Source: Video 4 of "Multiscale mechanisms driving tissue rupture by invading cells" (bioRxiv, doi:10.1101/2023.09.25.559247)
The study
The authors place clusters (spheroids) of human ovarian adenocarcinoma cells (OVCA433) on a confluent monolayer of immortalised human mesothelial cells (ZT, from a benign pleural effusion), as a model of ovarian tumour cells meeting the lining of the abdomen, and film the two together.

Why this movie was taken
It follows the fibronectin matrix on the apical (upper) side of the mesothelium while a spheroid sits on it. Red, labelled "Mesothelial", is E-cadherin tdTomato expressed by the mesothelial cells; green is fibronectin-GFP. No knockdown or drug is mentioned. The spheroid has no stated fluorescent label here; the greyscale inset at top right appears to be the matching brightfield view showing it. The printed clock runs from 0 to 147 min, 50 frames, about 3 min apart; live imaging was by spinning disk confocal with a 60x objective. Main view and inset have separate scale bars; their lengths are not stated for this movie.

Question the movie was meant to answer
How do the apical fibronectin network and the mesothelial cell layer behave over time in the presence of a spheroid?

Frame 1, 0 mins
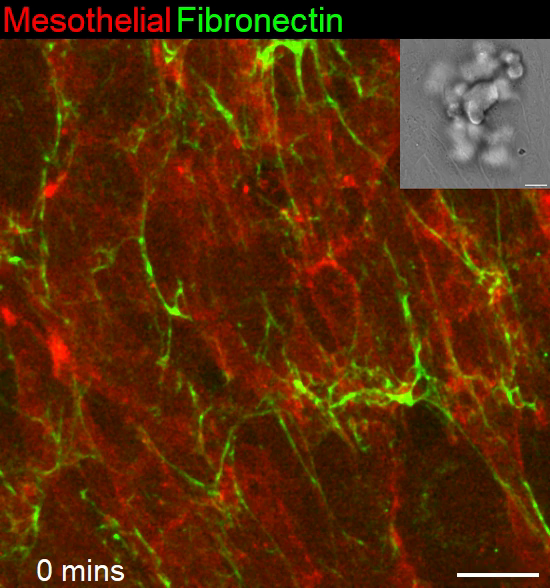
The mesothelium is the thin cell sheet lining the abdominal cavity, and ovarian tumour clusters must get past it to invade. Mesothelial cells secrete fibronectin and, as known from other systems, stretch it into fibrils by pulling through integrins coupled to contractile actomyosin, so the network both records and transmits force. In earlier work, ovarian cancer spheroids gripped fibronectin through α5β1 integrin and used myosin-driven traction to push mesothelial cells aside. This movie asks whether the apical fibronectin and the cells beneath it stay in place or move once a spheroid is present.

At the start the mesothelium looks largely continuous. E-cadherin-tdTomato marks elongated, closely packed cells with diffuse membrane signal and patchy borders, and the dimmer areas more likely reflect weak expression or membrane outside the focal plane than gaps. Fibronectin is already assembled into a sparse, branched network, with long strands partly following cell edges and thick cords meeting at bright nodes. The straight strands are probably under tension, while the curled ones may be slack. The brightfield inset shows a loose cluster of rounded tumour cells, not visibly spread, so invasion is not yet evident. One frame cannot tell whether the spheroid has already bundled the cords or the mesothelium built them beforehand.

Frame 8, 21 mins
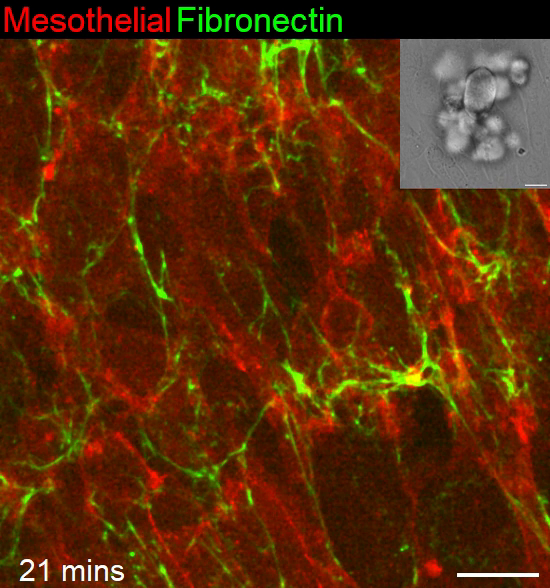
The mesothelium is starting to part, while the fibronectin on top of it is rearranged rather than dissolved. From about 3 min, at the authors' arrowheads, a narrow slit with little E-cadherin or fibronectin signal appears near the middle of the sheet. By 21 min it has widened steadily into an oval, so it is probably a true gap between cells, although a thinned or out-of-focus cell could look similar. The ring-shaped cell beside it shifts away and shrinks, and the long fibronectin strand on the opposite side moves outward. A second dark patch sharpens beneath the thick fibronectin node, so not all dim areas may be explained by weak expression.

The cords and nodes persist, which argues against wholesale matrix degradation. One straight bundle has become crumpled, perhaps because tension was released. Most tumour cells are still blurred, so they probably sit above the sheet, but one smooth cell or large bleb is sharp in the same focal plane as the mesothelium and enlarges. If inset and main view cover the same field, as their equally proportioned scale bars suggest, the slit opens directly beneath it. That makes tumour contact a good candidate trigger, by traction or by pushing, but mesothelial contraction could open the gap too.

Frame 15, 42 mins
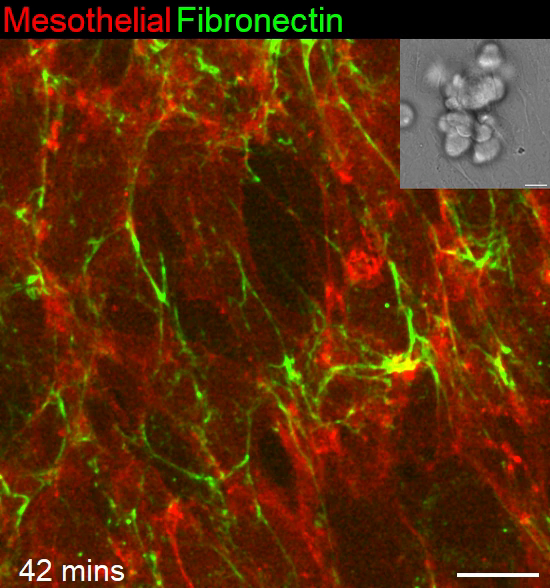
The central opening is now the dominant breach in the mesothelium, and it is growing while other gaps come and go. Its E-cadherin-lined edges have moved apart steadily, roughly doubling its length and width since 21 min. Its smooth, bowed rim suggests neighbouring cells retracting under tension rather than one cell dying. The dark patch under the thick node, which I flagged earlier, widens briefly, then largely refills with mesothelial signal by 42 min, so it was not a lasting breach. Other small dark patches appear lower in the sheet.

Fibronectin is carried along and remodelled. Faint strands still span the opening, one strand ends at its upper rim, and the ring-shaped cell beside it collapses into a narrow patch. The node becomes more compact and its upright cord straighter, consistent with contractile pulling. The spheroid rearranges and loses its large smooth bleb or cell, but has not visibly spread, so who generates the force remains unresolved.

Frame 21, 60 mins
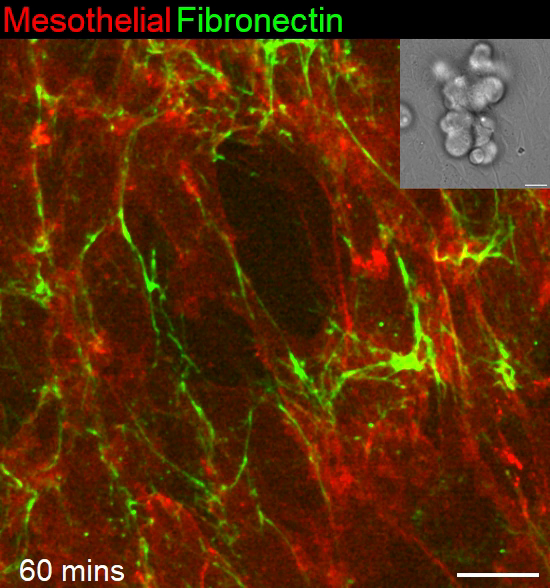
The mesothelium keeps retracting from the central breach, and a second weak site is now spreading across the sheet. The central opening gains roughly 60% in area, widening more than it lengthens, with its edges moving outward gradually rather than tearing abruptly. Across the rim cord, the dim area grows much faster, about fourfold in these 18 min. It keeps a faint residue of E-cadherin signal, some 15-20% of the level in the surrounding sheet, so it probably is a cell or overlap being stretched thin rather than a fully open hole.

The faint strands that crossed the central opening are largely lost by 60 min, so they probably broke, slid aside or left focus. Fibronectin beside the opening becomes a longer, straighter cord along its rim, while the strand at the upper edge is drawn back and curls, as if one end had come free. At the node, several parallel strands merge into a thicker cord and the bright E-cadherin patch beneath it disperses, consistent with bundling by traction while cell membrane moves relative to the matrix. The small lower gap refills.

The spheroid shifts its cells without visibly spreading. Tumour cells overlie both the breach and the thinning area if the inset shows the same field, but the force source is still unsettled.

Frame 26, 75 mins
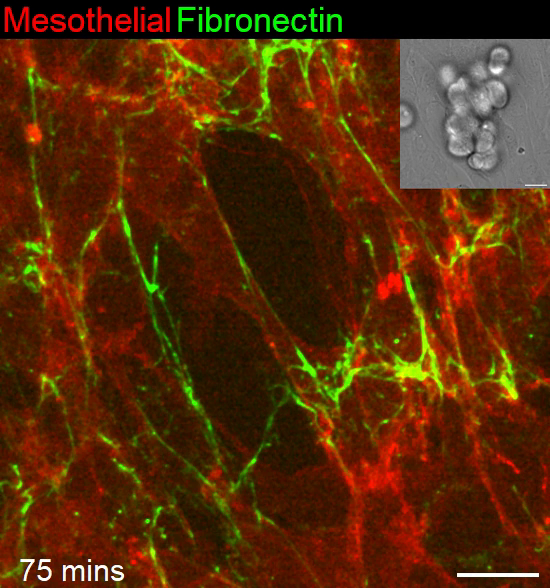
The mesothelium has now opened fully at a second site, so the sheet is parting on both sides of a narrow strap. The thinning area across the rim cord loses the last of its E-cadherin cover between about 63 and 69 min, as expected if a stretched cell margin finally pulled away. It then lengthens into a gap with distinct E-cadherin-lined borders and doubles in area over the interval, while the first breach grows by only about a fifth, so by 75 min the two are similar in size. The strap left between them carries a long, straight fibronectin cord, probably loaded from both sides.

Fibronectin again realigns with the retreating cells. The kinked, broken-looking strand beside the new gap becomes straighter and more continuous along its outer margin, and a curved branch is drawn nearly straight across its lower end, consistent with stretching. At the top of the first breach, the curled strand gathers along the rim. A bright E-cadherin patch compacts and moves outward, toward the upright cord, as its cell or membrane is displaced.

The spheroid shifts cells but stays rounded. Its cells appear to lie over both gaps, yet tumour traction and mesothelial contraction both remain possible.

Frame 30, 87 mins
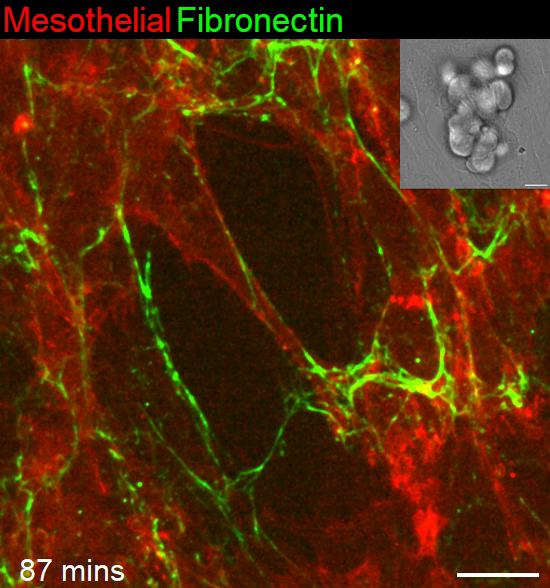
The mesothelium is retracting mainly around the second gap, which now overtakes the first in size. It more than doubles in area in 12 min, while the first opening grows by only about a fifth. Its inner margin pulls back into a sharp, concave E-cadherin-lined rim, leaving a thinner strap. The gap also spreads down past the curved fibronectin branch. Over the first half of this interval, the E-cadherin border continuing downward from the strap loses its connection, and bright membrane below the node gathers into a compact mass farther from the gap. This fits recoil of a cell edge after an attachment failed.

Fibronectin outlasts the cell cover: the branch still bridges the opening with almost no E-cadherin along it, so matrix links alone are not keeping the cells together. Paired strands at the outer side merge into a thicker cord, and the hooked strand folds against it, probably by traction-driven bundling. Mesothelial signal is now faint on both sides of that cord, so it may no longer mark the cell edge, as I suggested earlier. The tumour cells are still mostly rounded, with broad, smooth outlines over the lower gap.

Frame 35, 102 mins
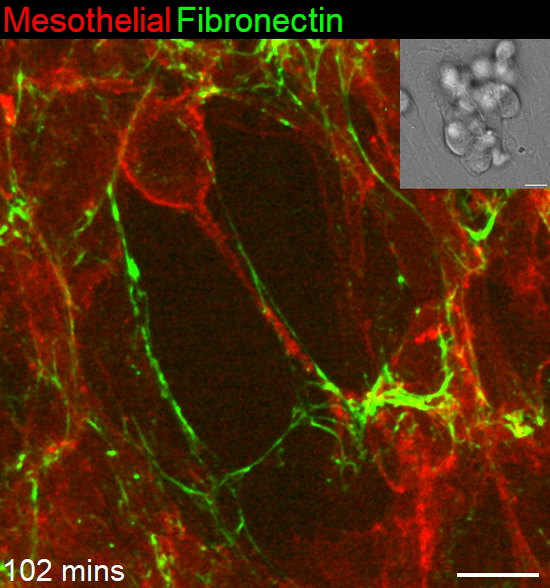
The mesothelial cell in the strap is losing its spread shape, leaving the two gaps separated by little more than its tail and a fibronectin cord. Between 87 and 96 min its sheet-like body narrows from a triangle to a rounded body with a neck. By 102 min E-cadherin outlines it brightly, and a thin, uneven membrane tail still reaches the node. Retraction after loss of lateral attachments could do this, but so could entry into mitosis, when cells round up actively yet stay tethered by retraction fibres (PMC7423972). The cell shows no clear fragmentation, so death is not the obvious explanation.

The long fibronectin cord stays taut but separates from much of the tail, so matrix and membrane are not moving as one unit. The node's strands pack into a denser bundle, while the E-cadherin mass below it stretches into a streak, consistent with continuing tension. The curved branch still bridges the lower gap.

The tumour cells meanwhile begin to spread. From about 93 min those over the lower gap, and one beside the first breach, turn from bright balls into broader, more translucent cells with smooth, sharp margins. This looks like flattening into the space the mesothelium is leaving, though large blebs cannot be excluded yet.

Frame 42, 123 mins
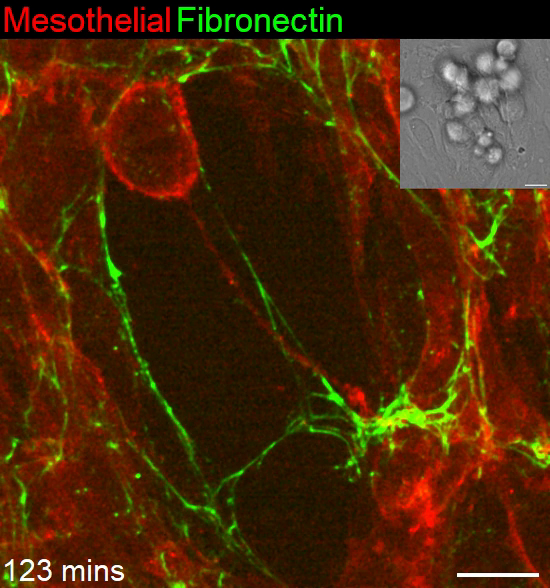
The tumour cells are spreading into the breach as the last mesothelial cell between the two gaps rounds up. In brightfield the broad margins seen earlier persist to at least 114-117 min and lose contrast, leaving thin, textured, translucent cells over the opening, with the lower margin reaching close to the gap's rim. Several upper tumour cells stay round. Cells that looked like blurred balls early on are now flat with the surrounding sheet similarly sharp, so refocusing alone does not explain it and passing blebs are unlikely. In other spheroids, such flattening goes with cells leaving the cluster and adhering to matrix (PMC1397876).

The strap cell has withdrawn almost completely into its rounded body. Its neck is absorbed as the tail thins to a faint, beaded strand, while E-cadherin-marked membrane gathers into a compact mass beside the node by 114 min and persists. This resembles a retraction fibre draining toward both anchored ends, probably under cortical and membrane tension.

The joined breach widens modestly. On the outer side of the second gap, the mesothelial border now lies clearly beyond the fibronectin cord, supporting my suspicion that this cord no longer marks the cell edge. Cord and curved branch stay suspended across space nearly free of mesothelium. At the node, the hooked strand straightens and joins the neighbouring upright cord, consistent with continued outward pulling.

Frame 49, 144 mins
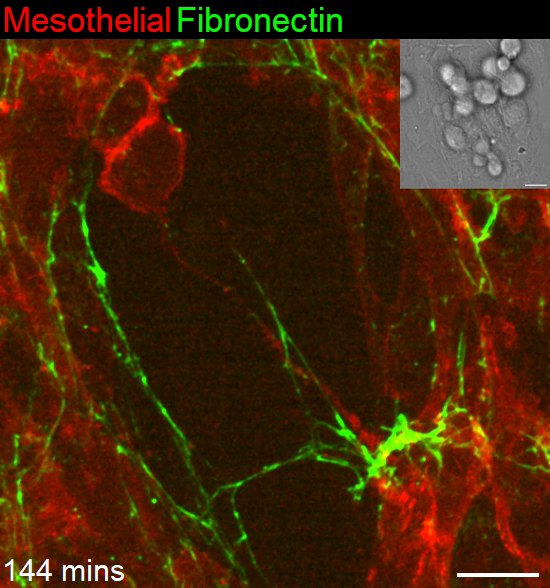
The strap cell divides, so its earlier rounding was probably mitotic, at least in part. At 132 min it is a single rounded body. At 135 min it elongates and a cleft cuts in from the side facing the first breach, and by 138 min two rounded compartments lie either side of a bright E-cadherin-marked boundary that persists to 144 min. An ingressing furrow followed by two bodies is the sequence of cytokinesis, and it makes a bleb or overlapping neighbour unlikely, although DNA is not labelled. The membrane thread it left behind fits a mitotic retraction fibre.

The mesothelium keeps giving way around it, with the breach growing by about a fifth since 123 min. On the far side of the first opening, a lens-shaped dark gap splits the thin margin and leaves a narrow E-cadherin strip. The fibronectin cord across the breach loses its visible upper connection between 132 and 138 min, as the cell divides, and ends in open space, while the membrane thread becomes kinked and discontinuous, suggesting that this tether has failed or slackened. The outer cord moves farther outward and the curved branch still bridges the gap. At the node, the mesh compacts as its upright cord loses its upper continuation around 138-141 min.

The lower tumour cells remain flattened over the breach while the upper ones stay round, so only part of the cluster has spread. Who pulls is still unresolved.

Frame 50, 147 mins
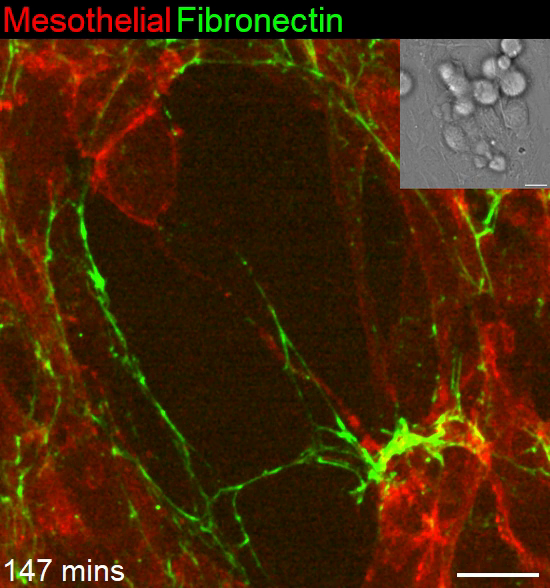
The two daughter cells are starting to flatten back down, which strengthens the division reading. In three minutes the upper one loses its smooth, rounded outline and broadens against its mesothelial neighbours. The lower one becomes broader and more angular, with straighter sides and corners, as if re-anchoring at a few points. Their shared E-cadherin boundary persists but looks thinner and straighter, more like a cell-cell junction than a fold. Re-spreading after mitosis fits, although a focus shift could add to the change, and DNA was not labelled.

This does not repair the sheet: the breach stays open and the membrane thread fades further. Fibronectin cords and the curved branch still span it, while the node stays compact and E-cadherin beneath it gathers into a star-like focus, suggesting continued local tension. Over the movie, then, the mesothelium parts while its fibronectin is mostly displaced, aligned and bundled rather than wholly lost. The space it leaves is not empty: several lower tumour cells lie flattened there, while upper ones are still round. The spheroid has therefore partly spread into the breach, but spreading became visible only after both gaps had opened, and without a force measurement this movie cannot say how much the tumour pulled.

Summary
The mesothelium is a barrier sheet whose cells hold to one another and to fibronectin, a matrix known from other systems to be stretched and bundled by integrin-linked actomyosin. At 0 min the sheet looked largely continuous beneath a branched apical network. A slit visible from about 3 min, beneath an enlarging smooth tumour cell or bleb, became an oval gap by 21 min and the dominant breach by 42 min, while a smaller patch refilled. A second area thinned from about 42 min, lost its last E-cadherin cover between about 63 and 69 min, and was twice the size of the first gap by 87 min. The mesothelial cell strap between them rounded up from 87 to 123 min, furrowed at 135 min, divided by 138 min and began flattening by 147 min, without closing the breach. Fibronectin was displaced, aligned along margins and bundled into cords and a compact node. Some strands disappeared and the central cord lost its upper connection between 132 and 138 min. Tumour cells stayed rounded until about 90 min, then several flattened into the opening while others stayed round.

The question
The movie answers most of it. With a spheroid present, the mesothelium parts progressively and apical fibronectin is reorganised rather than cleared wholesale: compare 0, 42, 87 and 147 min. The rounded, dividing mesothelial cell has a matching outline in the brightfield inset at 132-138 min, so inset and main view very probably show the same field. Both gaps then open beneath tumour cells, which favours their involvement. The straightened cords, merging strands and compact node fit traction, but tension was not measured. Spreading became visible only after both gaps existed, so it probably follows and may enlarge the breach rather than start it. This movie alone cannot show who pulls or whether fibronectin is needed. A companion movie from the study (Video 5) helps: control sheets under spheroids open from about 12 min and keep widening, whereas examples with mesothelial fibronectin or α5 integrin knockdown, or α5 integrin fused to inhibitory RhoA-T19N, show no comparable hole to about 177 min. So mesothelial matrix, its receptor and probably RhoA-driven contractility take part. These are single examples, none without a spheroid, and they do not exclude tumour traction.

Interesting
1. The strap cell furrowed at 135 min, became two cells by 138 min and flattened by 147 min. Mitotic rounding may weaken an already strained sheet, although both gaps existed beforehand, and the central fibronectin cord parted as the cell divided. Division is very likely, its role in clearance speculative. Label chromatin, then compare opening rates with and without a cell-cycle block.

2. Fibronectin cords remained across E-cadherin-poor space from 87 to 147 min, the same space into which tumour cells flattened. Matrix may outlast mesothelial cover and offer tumour cells a foothold. I am confident that matrix and mesothelium separate, less so that tumour cells grip these cords. Label the tumour cells, take z-stacks, and cut cords by laser to measure recoil and see whether spreading stops.

3. Some dark patches refilled (42 and 60 min) while others grew. Breaches may become lasting only beyond a critical size or tension, once local anchors fail, or when a tumour cell occupies them. This is a tentative idea, since focus or neighbouring cell movement could mimic refilling. Ablate single cells at different distances from spheroids and measure closure, with and without myosin inhibition.

